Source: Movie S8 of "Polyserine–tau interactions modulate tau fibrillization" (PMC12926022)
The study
The authors use cultured human cells and purified proteins to ask whether and how polyserine domains interact with tau, and whether polyserine affects where and how tau aggregates form.

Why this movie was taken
It shows cells with stress granules lacking added polyserine; a companion movie uses G3BP1 fused to a 42-serine stretch. The cells are HEK293T tau biosensor cells (CFP/YFP-tagged P301S tau repeat domain) stably expressing mRuby-G3BP1. They were transfected with fluorescent tau seeds (sonicated fibres made in vitro) and treated with pateamine A, a translation inhibitor that induces stress granules. Magenta: mRuby-G3BP1. White: tau seeds labelled with Janelia Fluor 549. Green: the cells' own tagged tau, including aggregates. Blue: nuclei (Hoechst). Single merged panel, live imaging, one image every 10 min for 16 h. The legend says imaging began immediately after seed transfection; the methods say pateamine A was added 7 h after transfection, just before imaging. No clock or scale bar is visible in the frames supplied.

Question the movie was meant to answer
Where are the tau seeds and any tau aggregates relative to the G3BP1 stress granules over time?

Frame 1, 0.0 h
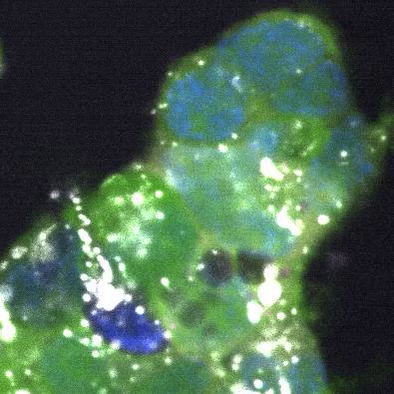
These HEK293T cells carry a tau reporter, the P301S repeat domain, which stays soluble until a fibrillar seed templates it into amyloid. Transfected seeds usually enter by endocytosis, and only those reaching the cytosol can recruit this pool. The cells also express mRuby-G3BP1, an RNA-binding protein. When pateamine A disrupts eIF4A function and blocks initiation, mRNAs released from ribosomes condense with G3BP1 into stress granules. Without added polyserine, the movie asks whether seeds or new aggregates associate with those granules anyway.

At the start, the cells' tau is still mostly soluble: it fills cytoplasm and nuclei diffusely, at levels that differ between cells, and no distinct tau inclusion is clear. Seeds are already abundant, as scattered puncta, large clumps and a beaded row that probably follows a border between cells. Some lie over the cytoplasm, but one plane cannot separate surface-bound, endosomal and cytosolic seeds, so their presence does not settle when transfection occurred. G3BP1 shows no convincing granules, consistent with stress granules not yet having formed; mRuby and JF549 overlap spectrally, so bright seeds could mask small ones. One compact nucleus beside a seed clump stains strongly with Hoechst and holds little reporter; its cell could be dying, express little tau, or have lost soluble tau to an aggregate outside this plane.

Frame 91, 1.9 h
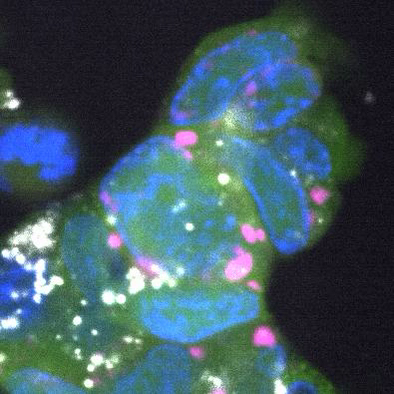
The cells have now mounted a stress-granule response, probably because pateamine A-induced mRNA release lets G3BP1 and RNA condense. The first small G3BP1 foci appear at about 0.2 h, and granule area then rises about fivefold between 0.6 and 1.7 h. The number of granules changes little after the first hour while the largest grow, beside and between nuclei. Their rounded or lobed outlines suggest growth and fusion of liquid-like condensates, though 10 min sampling and focal drift prevent tracking individual mergers. G3BP1 signal over nuclei probably marks granules above, below or in folds of the nucleus.

Seeds become much scarcer in this plane: their bright area falls by more than half after 0.6 h. Degradation, loss from the surface, bleaching or focus could each contribute. Most granules lie apart from the remaining seeds. Some seeds touch granules beneath the large central nucleus, but seeds and granules crowd the same narrow cytoplasm, so contact alone does not show recruitment. The cells' own tau stays diffuse, with no clear inclusion; its early dimming is shared across cells, as bleaching or focus would produce. The compact nucleus broadens and fades, which argues against a dying cell.

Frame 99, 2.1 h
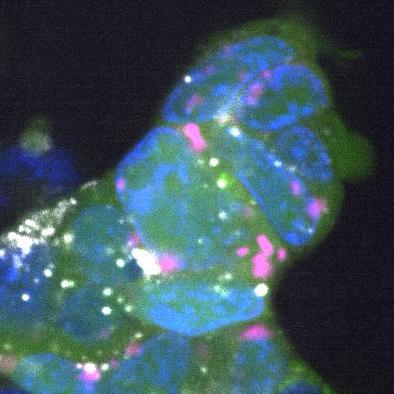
The stress granules persist and keep rearranging, as expected of mobile condensates while pateamine A holds initiation down. To the right of the large central nucleus, the lobed G3BP1 bodies are now a tight cluster of several, and the granule above that nucleus has elongated. Granules may be touching, fusing or separating, but 10 min steps and a shifted focal plane cannot tell which.

Seeds below the central nucleus now form one compact clump against a G3BP1 granule, and another seed touches a granule near the bottom. The two signals lie side by side rather than intermixed, so this looks more like crowding, perhaps of seed-filled endosomes, than recruitment into the condensate.

The cells' tau may show its first local change: a small reporter-bright spot beside a seed between the central and elongated nuclei, away from the large granules. This could be early templating of soluble tau onto that seed, but one frame cannot establish an aggregate. Elsewhere the reporter remains mostly diffuse.

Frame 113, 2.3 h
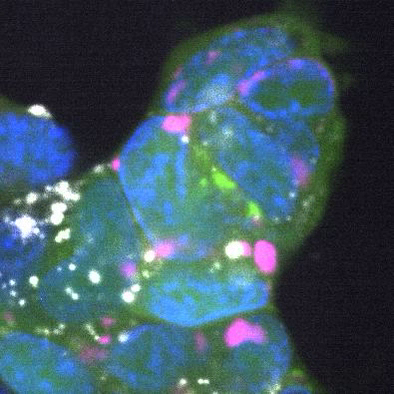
One cell's soluble tau has now probably converted into aggregate: two intensely reporter-bright, elongated bodies lie in the cytoplasm between the central and elongated nuclei. This strengthens the earlier templating reading. The spot was still small at 2.2 h, so assembly looks fast, perhaps by fibril growth plus gathering of smaller aggregates, although a focal shift, evident from the sharpened nucleus at far left, could have brought existing material into view. Neither body contains an obvious seed; the seed beside the first spot may have moved out of plane, or the templating seed may be too small to see.

Both bodies lie apart from the large stress granules, with only faint G3BP1 signal beside the lower one, so this first aggregation does not appear to need a large granule. Meanwhile, the clustered granules right of the central nucleus became two-lobed, then a smooth oval, supporting liquid-like fusion. A seed clump sits against a small neighbouring granule, still without visible mixing.

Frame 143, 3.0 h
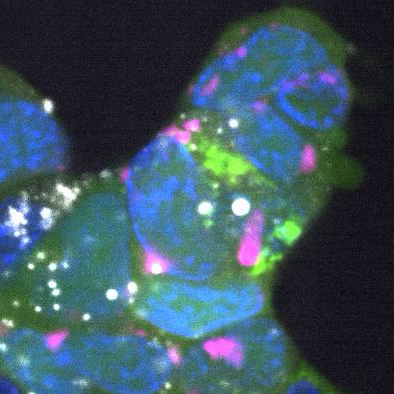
The aggregating cell keeps converting soluble tau into amyloid. The two elongated bodies have become a broad irregular mass between the nuclei and several clumps along the cell's outer edge, together covering about twice the area they had at 2.3 h. The cell's existing reporter is supplying them: diffuse reporter in the central nucleus drops by about a quarter while the nucleus below it stays steady, so bleaching or focus is not the cause. Growth is not a simple outward spread: the central body thickens by 2.7 h, appears as scattered puncta at 2.9 h and is dense again at 3.0 h. Fibril clusters may be loosening and regathering, perhaps by cytoskeletal transport, but focal drift could also do this. Other cells' tau stays largely diffuse.

A seed clump touches the edge aggregate at 2.9 h, and small reporter spots lie beside another seed at 3.0 h, consistent with seeded growth.

The outer aggregate now abuts the large granule, but tau and G3BP1 remain side by side, so proximity has increased without clear mixing. That granule elongates, while the upper one curves and then appears as several pieces, suggesting deformable condensates squeezed between nuclei and aggregates. Below the central nucleus, a seed overlaps G3BP1, possibly only in projection.

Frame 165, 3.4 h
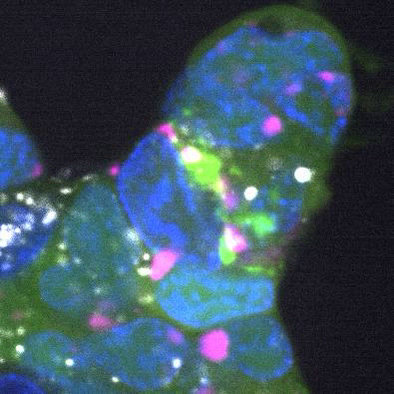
The aggregating cell is drawing down its soluble tau and gathering the product into denser bodies, which now touch stress granules at several points. Diffuse reporter in the central nucleus has fallen to about half its 2.2 h level, while the nucleus below is unchanged. The ragged central mass becomes compact, probably by fibril packing or transport along the cytoskeleton, with G3BP1 signal at both ends. The long granule near the cell edge is first interrupted by a seed, then curves over the neighbouring aggregate, as a soft condensate would around a stiffer amyloid body. Tau and G3BP1 still keep mostly separate territories, so this is contact more than mixing. The white cores in two granules could be seeds, or tau and G3BP1 signals overlapping.

Seed contacts look temporary: a large seed rests at the end of the central aggregate, but ten minutes later the seeds nearby lie free. Below the central nucleus, the granule that overlapped a seed is now clear, with seeds beside it, favouring projection or passing contact.

In a lower cell, an irregular granule rounds up, consistent with liquid-like relaxation. Tau elsewhere stays largely diffuse.

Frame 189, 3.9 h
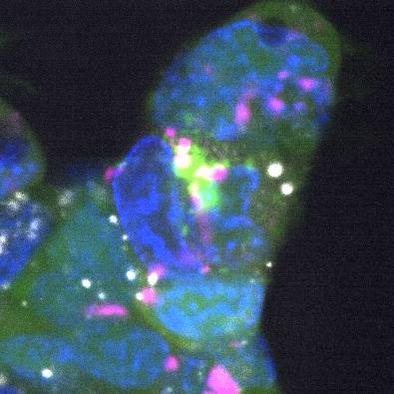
The aggregating cell is exhausting its soluble tau as its aggregates come together, probably gathering into one juxtanuclear deposit much as cells elsewhere collect misfolded protein along microtubules. Diffuse reporter in the central nucleus has dropped to about a quarter of its 2.2 h level, while the nucleus below is steady, so nuclear tau is probably leaving to feed the cytoplasmic fibrils. The separate clumps near the cell edge become strands arching around a G3BP1 granule at 3.6 h, then meet the central mass by 3.8 h. By 3.9 h a single irregular body fills the cleft beside the central nucleus, although a focal shift could hide remaining outer clumps.

Granules now line the deposit at its upper end, side and lower edge. The white zone at the upper end has persisted since 3.4 h and another appears by 3.9 h, so my "side by side" reading needs loosening: tau and G3BP1 may overlap there, though embedded seeds would look the same.

Two large seeds meet at 3.6 h; one apparently touches the deposit at 3.8 h, but both lie near the cell edge by 3.9 h. Such movement suggests endosomal cargo rather than captured templates. Neighbouring cells' tau stays diffuse.

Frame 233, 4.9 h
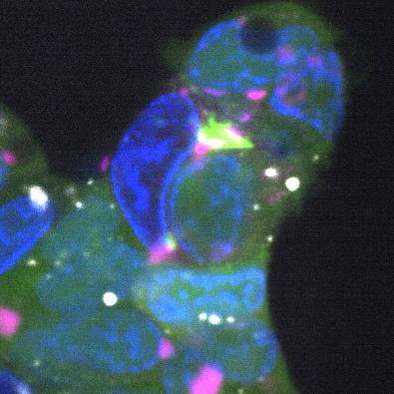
The aggregating cell has almost emptied its nucleus of soluble tau and packs the aggregate into one dense deposit. By 4.7 h the central nucleus, now a crescent, has no measurable diffuse reporter, whereas the nucleus pressed against its inner side, probably another cell's, keeps its own. The mass withdraws from the cleft between them by 4.3 h, and by 4.7 h it is a wedge, flat against this right-hand nucleus and ragged on its far side, as a stiff fibril bundle might look. Its area in this plane halves, through tighter packing or part of it leaving the plane. The right-hand nucleus rounds out, perhaps because the deposit no longer indents it, although a different focal plane could contribute.

G3BP1 granules stay attached throughout, shifting from the deposit's ends to its lower corner and tip. The white zones now follow these contact edges rather than forming discrete round spots, favouring local tau–G3BP1 overlap over embedded seeds, though blur could also produce it. Large seeds touch the deposit at 4.1 h and its lower granule at 4.7 h, then leave, so seed contact remains transient. By 4.9 h a small reporter spot abuts another granule at the cleft's lower end, possibly a second aggregate.

The upper nucleus becomes deeply lobed, with granules in its folds, supporting that earlier reading. Other cells' tau stays diffuse.

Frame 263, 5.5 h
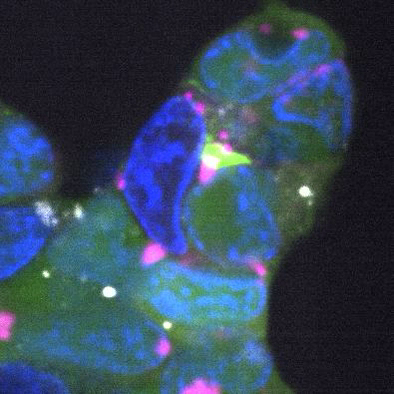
The main tau deposit is mostly holding its form, its surface smoothing as fibrils probably pack more tightly, while a second aggregate moves independently of granules. The reporter spot at the cleft's lower end is a bright oval body by 5.1 h and lies higher in the cleft, separated from the G3BP1 granule, at 5.2 h. It then disappears from view by 5.4 h, more likely leaving the plane than dissolving, since amyloid rarely disassembles so fast. Its contact with that granule was therefore not lasting.

The main deposit differs: a granule stays at its lower corner with a persistent white overlap zone, and small granules line its upper side. A large seed comes close to the lower cleft granule at 5.4 h but is clear by 5.5 h, again passing contact.

G3BP1 brightens into a granule below the central nucleus, by coalescence or focus, and forms a thin streak between the upper nuclear lobes, as if squeezed there. The central nucleus stays empty of soluble reporter, as expected if pateamine A prevents resupply. Most neighbouring cells' tau remains diffuse, and few bright seeds are left in this plane.

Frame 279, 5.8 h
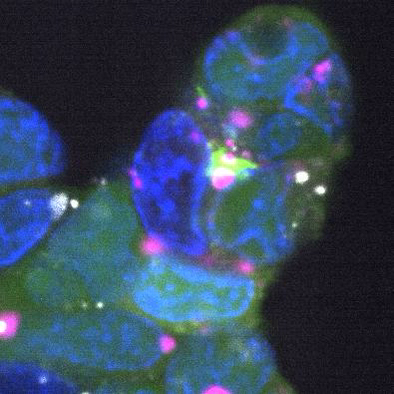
The aggregating cell's tau deposit stays a stable wedge while the G3BP1 granules on it keep changing shape, as expected of soft condensates attached to a stiffer fibril mass. The lower-corner granule goes from elongated to nearly round by 5.8 h, with its upper part overlapping tau and its lower part free. Partial embedding or partial wetting of the fibril surface could produce this, but so could one body lying over the other. Small granules on the upper side and tip come and go, so those contacts look looser.

A thin tau strand, only faint at 5.5 h near the upper end of the central nucleus, is clearer by 5.8 h beside a small granule. It may be a second assembly, or one coming into focus.

In a cell at the lower left, a granule stretches at 5.7 h and is compact again at 5.8 h, now with a bright white core. Tau there remains diffuse, so a seed overlying or entering the granule is likelier than new aggregate. Other large seeds move without associating with granules.

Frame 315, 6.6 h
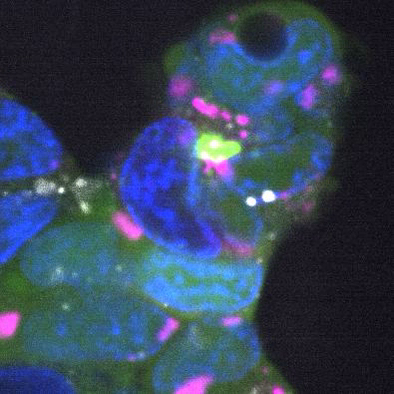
The tau deposit stays one compact body while the G3BP1 attached to it flows, supporting a soft condensate wetting a stiffer fibril mass. The round lower-corner granule spreads along the deposit's lower face, extends a tail at 6.2 h, forms a crescent at 6.3 h and is lobed by 6.6 h. Contact lasts throughout, but the white overlap zone broadens and then shrinks to small patches, so apparent mixing depends partly on how the two bodies lie in the plane.

On the upper side, granules become a beaded row, separated from the deposit by 6.6 h, confirming looser contacts there. The thin tau strand fades by about 6.1 h, leaving only faint specks, so a lasting second assembly looks less likely.

A second cell may be starting to aggregate out of view. The far-left nucleus has lost more than half of its diffuse reporter since 5.5 h while other nuclei keep theirs, which repeats what the central nucleus did as its deposit grew, though no aggregate is seen in that cell. The lower-left granule loses its white core by 5.9 h, favouring a passing seed. A vacuole-like body excluding tau sharpens in the upper cell's nuclear notch, so it probably helps shape that lobed nucleus. Tau in other neighbours remains diffuse.

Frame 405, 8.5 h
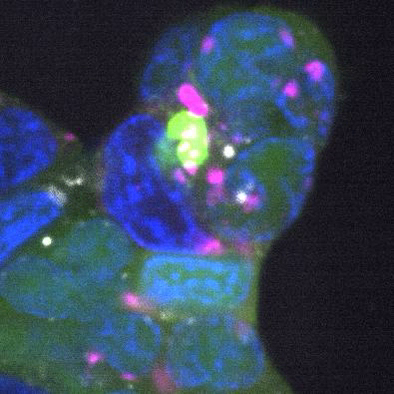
The aggregating cell's deposit turns and shows a broader face, while G3BP1 condensates regroup around it. The wedge pivots away from lying flat against the right-hand nucleus by 7.2 h, stands nearly upright by 8.2 h and occupies roughly twice its earlier area by 8.5 h. The nuclear pool was already empty by 4.7 h, so fresh recruitment of nuclear tau cannot explain this; rotation, together with clumps such as the hazy tau signal beside it entering the plane, is the likelier cause.

Contacts swap sides. The spreading lower granule is reduced to a small spot by 7.2 h, while the upper granules cluster by 7.8 to 8.1 h and form one smooth elongated body on the deposit's tip at 8.5 h, consistent with coalescence. Upper contacts are therefore not always loose, as I suggested.

Several discrete white spots now lie inside the deposit, weakening my edge-overlap reading: they could be G3BP1 pockets trapped in tau, or embedded seeds. Large seeds nearby stay separate from the deposit. The upper cell's vacuole shrinks or leaves the plane as its nucleus rounds out. The far-left nucleus is now almost empty of reporter, strengthening the case for an aggregate outside the view, while other neighbours' tau remains diffuse.

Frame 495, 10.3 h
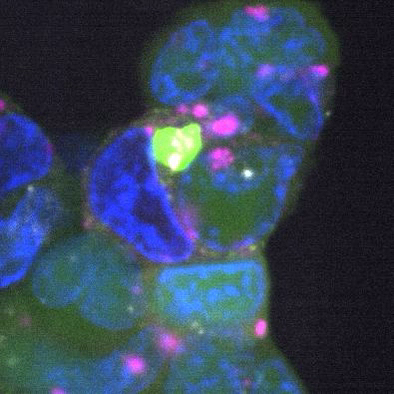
The aggregating cell is repacking or turning its deposit, while the stress granule on its surface comes apart. The upright body looks smaller at 9.1 h, becomes rounder by 9.4 to 9.7 h and is blocky by 10.3 h, with about the same area as at 8.5 h. Such reversible changes fit a solid body turning in and out of the plane better than steady growth.

The smooth G3BP1 body at the tip rounds up by 9.1 h, spreads over the deposit's shoulder by 9.7 h, and by 10.3 h is several granules mostly clear of tau. Coalescence was thus reversible, or those granules were only crowded together. A white overlap at that contact disappears as they separate, but white spots deeper inside persist, favouring embedded seeds or trapped G3BP1 over surface contact.

A large seed touches a granule below the deposit at 9.1 h and is gone by 9.4 h, again a brief contact. Most neighbours keep granules and diffuse tau, so a persistent granule does not by itself trigger aggregation here. The far-left nucleus stays empty of reporter.

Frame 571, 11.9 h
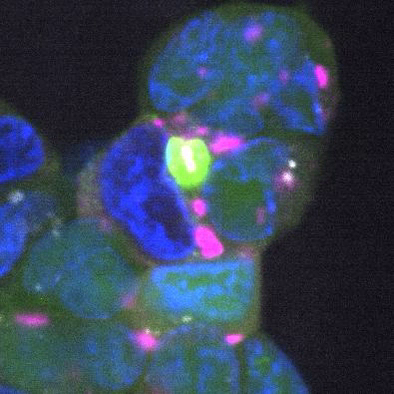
The aggregating cell is reshaping its tau deposit rather than enlarging it, while its G3BP1 stays mobile. The blocky body becomes heart-shaped by about 11 h and a smooth oval by 11.9 h, with no gain in area, through tighter fibril packing or turning. Its several internal white spots give way to one central rod that moves with the deposit. This favours material embedded in the tau, seeds or trapped G3BP1, over surface contact, though very bright tau spilling between channels could look similar.

Outside, an elongated granule reaches the deposit's shoulder by 10.7 h, then appears as two pieces by 11.4 h, again reversible contact. Lower in the cleft, a small G3BP1 spot grows from 10.6 h into a large body as nearby haze fades, probably by coalescence, with focus contributing. It enlarges away from tau, so the deposit is not drawing in all the cell's G3BP1.

A seed touches a granule at 10.6 h, and one overlaps G3BP1 beyond the right-hand nucleus at 11.9 h, with no new inclusion beside it. Soluble tau is starting to change elsewhere: the lower-left nucleus has lost about a quarter of its diffuse reporter since 10.3 h, and from about 11.6 h a faint reporter streak lies over a Hoechst-poor part of the lower-right nucleus. Both could be early aggregation; other neighbours' tau remains diffuse.

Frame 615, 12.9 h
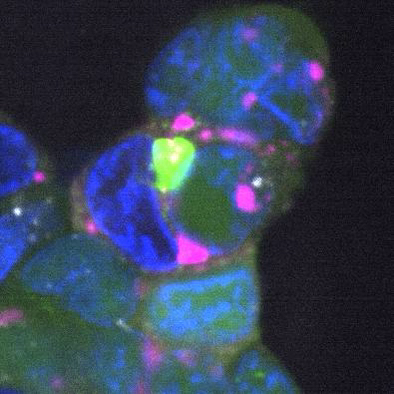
The aggregating cell keeps its tau in one stable deposit, while the softer G3BP1 condensates around it reshape much faster. The oval becomes a flat-topped wedge tapering into the cleft, most clearly after 12.4 h, without clear growth, so repacking or turning remains likeliest. Its internal white rod resolves into two or three spots, suggesting several embedded bodies seen from a new angle, although their identity stays unresolved.

A granule meets the deposit's upper edge by 12.3 h, overlaps it at 12.4 h, then sits clear from 12.5 h, again reversible contact. Its neighbour stretches into a streak between nuclei. The large granule at the cleft's base turns triangular, elongates up the cleft at 12.5 h and is triangular again by 12.9 h, as a deformable condensate squeezed between nuclei would.

Beyond the right-hand nucleus, G3BP1 haze becomes a compact granule by coalescence or focus. The seed that overlapped G3BP1 there now lies beside it, favouring crowding over capture. Aggregation is probably under way in two neighbours: the reporter streak over the lower-right nucleus is distinct from 12.6 h, and the lower-left nucleus has lost over a third of its diffuse reporter since 10 h, with a seed-like filament at its edge.

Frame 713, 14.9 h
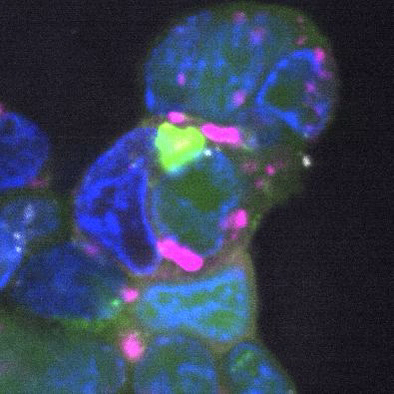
Tau aggregation is advancing in neighbouring cells, while the established deposit holds its mass. The lower-left nucleus loses most of its remaining diffuse reporter, down to about a fifth of its 10 h level, while the upper cells stay nearly steady. Small reporter-bright spots gather at its edge from about 13.5 h beside the seed-like filament, and lie next to a G3BP1 granule by 14.6 h, consistent with local templating that drains this cell's soluble tau. The granule could have arrived by crowding. In the lower-right cell, the reporter streak recurs in Hoechst-poor areas of the nucleus. In other work on these cells, tau also aggregates in nuclear speckles (PMC9934293), but this plane cannot place the streak there.

The main deposit broadens from a tapered wedge into a triangle, probably by turning. Its embedded spots blur into one pale patch, leaving their identity open.

G3BP1 stays fluid: the granule over the right-hand nucleus, perhaps in a fold, becomes a crescent at its rim by 14.6 h, then a small body. Upper granules gather and abut the deposit again without obvious mixing. A seed reaches its edge at 14.9 h, too late to tell whether it stays.

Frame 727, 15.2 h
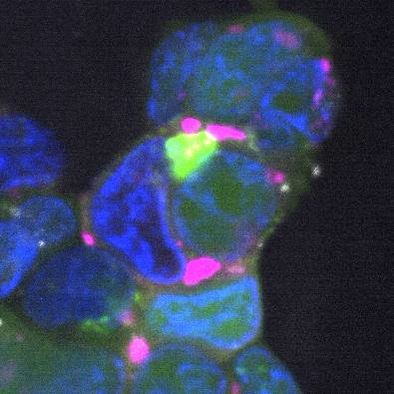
The aggregating cell keeps its tau in one stable wedge, while the soft G3BP1 condensates above it press closer. Two granules lie along the deposit's upper edge at 15.1 h, nearly joined, with a thin white line at the contact. By 15.2 h they are separate again, one rounded and one tapered, both still touching tau. The overlap stays at the boundary, so this looks like surface contact or blur rather than mixing. The pale patch inside the deposit resolves into two or three spots again, supporting embedded bodies. The seed at its edge is gone by 15.1 h, another passing contact.

Tau aggregation in neighbours looks firmer. Small reporter bodies line the lower edge of the lower-left nucleus, partly away from the nearby granule, and that nucleus is now almost empty of soluble reporter, as the central one became when its deposit formed. In the lower-right cell, the streak becomes separate spots over the nucleus at 15.1 h, then fades, probably by focus. That pattern would fit nuclear-speckle tau, but there is no speckle marker here.

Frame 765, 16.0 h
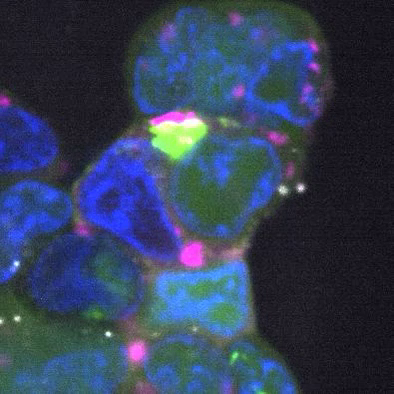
The aggregating cell keeps its tau in one compact wedge, while stress granules spread into a cap on its upper face, consistent with coalescence and wetting of a stiffer fibril mass. The two upper granules meet by 15.5 h and form a flattened body along the tau by 15.6 h, staying attached to 16.0 h as smaller pieces sit off to one side. A white contact line varies in width but follows the boundary, so extensive mixing remains unsupported. Internal pale spots persist, still unidentified. The cleft-base granule divides, spreads and becomes compact again without meeting the deposit.

In the lower-right cell, reporter spots over Hoechst-poor parts of the nucleus become a bright branched body by 16.0 h, strengthening the case for aggregation there. The lower-left bodies reduce to one clear spot, probably because the others left the plane, since that nucleus has lost about nine tenths of its soluble reporter. Seeds still lie mostly apart from granules, and a seed clump outside the cells at 15.7 to 15.9 h suggests some never entered.

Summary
These HEK293T cells carry soluble P301S tau reporter that a fibrillar seed can template into amyloid. At 0.0 h the reporter was diffuse, seeds were abundant and stress granules were not evident. G3BP1 foci appeared at about 0.2 h and granule area levelled off by about 3 h, while bright seeds became far scarcer in this plane. This fits pateamine A acting just before imaging, with released mRNA condensing with G3BP1. One cell's tau went from a small spot at 2.1 h to two bright bodies by 2.3 h and scattered clumps by 3.0 h, which gathered into a single juxtanuclear deposit by 3.9 h, probably by transport and fibril packing. Over the same time its nucleus lost diffuse reporter: about half by 3.4 h and all that could be measured by 4.7 h. The deposit then turned, compacted and changed outline; its larger area after 8.5 h probably reflects turning, since the nuclear pool was already empty. Granules reshaped faster, meeting and leaving it repeatedly, and formed a cap on it by 15.6 to 16.0 h. The far-left nucleus lost its reporter between about 5 and 8 h and the lower-left one between about 10 and 15.5 h, the latter with small bodies at its edge from about 13.5 h. Bodies over the lower-right nucleus built up from about 11.6 h. Other neighbours kept diffuse tau despite having granules.

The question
The movie answers this partly. Most seeds lay apart from granules, and contacts (3.0, 5.8, 11.9 h) usually ended within a few frames. The first aggregates appeared away from large granules (2.3, 3.0 h), so a large granule does not seem required to start them. The mature deposit often touched granules, sometimes for hours (5.8 h) and at the end along a broad face (16.0 h), but each body mostly kept its own territory. Earlier work on these biosensor cells likewise found aggregates forming independently of stress granules, with transient surface docking later (PMC9934293). White zones are ambiguous, because overlapping tau and G3BP1 signals look like seeds in this merge. One plane, one large deposit and no polyserine cells here prevent any conclusion about frequency or polyserine's effect.

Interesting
1. Aggregation seems to drain the nuclear pool of soluble tau. The central nucleus emptied from 2.3 to 4.7 h as its deposit formed, while the nucleus below changed little, which rules out general bleaching. The companion polyserine movie shows a similar loss beside its aggregate. The lower-left nucleus began to dim around 10.3 h, before any body was visible, so nuclear dimming may report aggregation outside the plane, as it may in the far-left cell. I am confident of the loss, moderately of the cause. Nuclear intensity in z-stacks, against unseeded cells, would test it.

2. G3BP1 flattens along the deposit at 16.0 h while the tau keeps its form, suggesting a condensate wetting a stiffer amyloid surface. I am moderately sure of lasting contact, less of wetting, since crowding between nuclei could mimic it. Fast 3D imaging with G3BP1 photobleaching, or purified condensates added to fibrils, would help.

3. The lower-right cell has branched reporter bodies in Hoechst-poor parts of its nucleus by 16.0 h, possibly tau in nuclear speckles or a cytoplasmic fold. A preprint finds nuclear aggregates only after cytoplasmic ones (PMC12934672), yet no cytoplasmic aggregate is seen here; one may lie out of plane. Confidence in location is low. SRRM2 staining with a lamin marker and optical sections would decide.

